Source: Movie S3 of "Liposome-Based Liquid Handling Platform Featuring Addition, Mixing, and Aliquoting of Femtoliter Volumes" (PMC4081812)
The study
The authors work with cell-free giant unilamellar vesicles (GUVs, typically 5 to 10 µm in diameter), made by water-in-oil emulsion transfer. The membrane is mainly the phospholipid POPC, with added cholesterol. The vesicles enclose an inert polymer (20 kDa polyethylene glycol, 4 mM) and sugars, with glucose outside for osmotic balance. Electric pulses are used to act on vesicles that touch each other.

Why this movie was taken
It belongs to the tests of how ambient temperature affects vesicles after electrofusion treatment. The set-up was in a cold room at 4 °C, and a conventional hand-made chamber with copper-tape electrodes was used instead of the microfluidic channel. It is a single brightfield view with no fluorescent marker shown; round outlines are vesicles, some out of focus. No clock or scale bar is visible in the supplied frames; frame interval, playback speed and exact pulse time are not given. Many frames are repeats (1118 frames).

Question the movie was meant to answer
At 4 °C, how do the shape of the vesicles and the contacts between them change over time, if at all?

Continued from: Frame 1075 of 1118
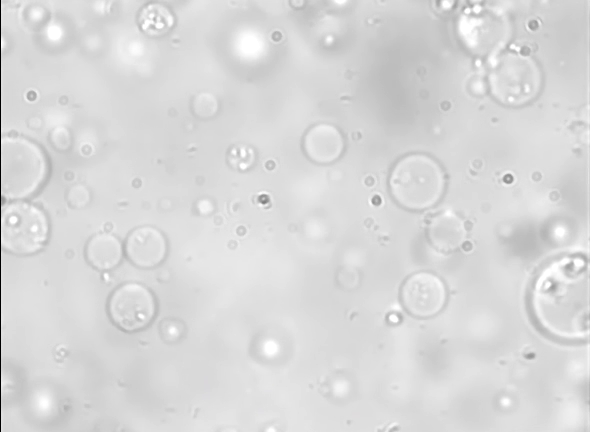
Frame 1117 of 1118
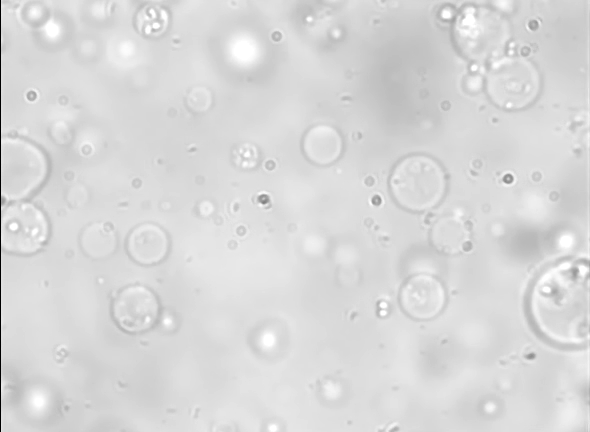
The last contact in the left-hand trio now opens, so at 4 °C this product ends as three separate round vesicles. The upper two stay in contact while the left one rises slightly past its partner; a gap then appears near the end and widens to about a fifth of the left vesicle's diameter, as that vesicle fades into another depth. Tilting would bring the outlines of touching spheres closer together or make them overlap, so this gap is real.

Both spheres keep their size and round outline. That fits either a narrow neck breaking and resealing without gross leakage, or already closed vesicles losing weak adhesion; only a loose tether would be too thin to see. The delay after the lower vesicle parted suggests that junctions within one product give way separately, possibly by chance.

The central smooth and granular daughters drift further apart again, by about half a vesicle diameter, and the other separated products stay unmerged. The left-edge product's lobes still meet along a border, with no gap. Cold therefore permits the sequence from fusion through budding to separation, but not every contact finishes it within this movie.

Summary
Each vesicle is a fluid POPC–cholesterol bilayer around PEG and sugars. Fusion leaves more membrane than one sphere needs, and PEG gains free volume when that surplus is stored in buds. With no clock, I give times as frame numbers.

Separate round vesicles gathered into chains by frame 76, probably in an AC field. Just after frame 77 the borders at many contacts vanished together, as expected if a pulse opened pores there, although no pulse is visible. The products then became slack and lobed (frames 112–121). By frames 262–343 most had settled into near-spherical compartments touching side by side, and these contacts persisted for hundreds of frames. The central product's two vesicles parted while out of focus, between about frames 650 and 707. The left-hand trio lost the bridge to its lower vesicle at about frames 725–741, and the right-hand pair parted at about frames 750–780; both gaps were wider by frame 877. The trio's upper two parted only after about frame 1105. The daughters stayed round and none visibly re-merged. The left-edge product, made from the large vesicle, behaved differently: it pinched by frame 262, showed an open waist at about frames 685–875, and was crossed by a border again from about frame 960, without parting.

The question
At 4 °C the vesicles change shape in sequence: touching vesicles fuse, the products bud into joined lobes, and many lobes later separate into closed spheres. The movie answers the descriptive question clearly for fusion and budding (frames 76–343) and for the loss of contact (about frames 650–1117). It answers the mechanism only partly. No neck is seen being cut, so some "fission" could be already closed vesicles losing adhesion, and thin tethers would be invisible. The authors' tweezers movie shows that touching daughters can be joined by a lipid tube that draws them back together after stretching. Here gaps wander without such recoil, which argues against taut tubes but not slack ones. The movie cannot show that cold causes or speeds separation, because there is no matched warmer control, known pulse time or frame interval. Few products are followed, and focus shifts hide parts of the process.

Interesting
1. Junctions did not share one fate. In the trio, the lower vesicle lost its bridge by about frame 741, but the upper pair parted only after about frame 1105. The left-edge neck narrowed, opened again and closed again, which suggests that a budded neck can stay uncut and reversible for a long time. Necks may break independently, by chance, or differ in width or adhesion. The delay is clear; the cause is a guess, and the left-edge product is only partly in view. Membrane-dye bleaching across each junction would test lipid continuity, and timing many junctions would test for random breakage.

2. The central product yielded one smooth and one granular daughter. The granules came from one small fusion partner, stayed at that end as the product elongated, and were nearly all kept by one daughter. Contents too large to pass a narrow neck may therefore be inherited according to where they lie when it forms. Confidence is moderate, since focus interrupted tracking and it is one case. Differently labelled inner vesicles could be counted in daughters.

3. The right-hand pair's lower lobe lost nearly a fifth of its diameter while its upper lobe grew by roughly 5% (frames 262–321), then both held. Focus is unlikely to change the lobes in opposite directions, so contents probably flowed through an open neck until it closed, leaving unequal spheres that match the slack available. Confidence is moderate, because the lower lobe was not fully round at first and some leakage is possible. Confocal volumes with bleaching of a lumen dye would test this.

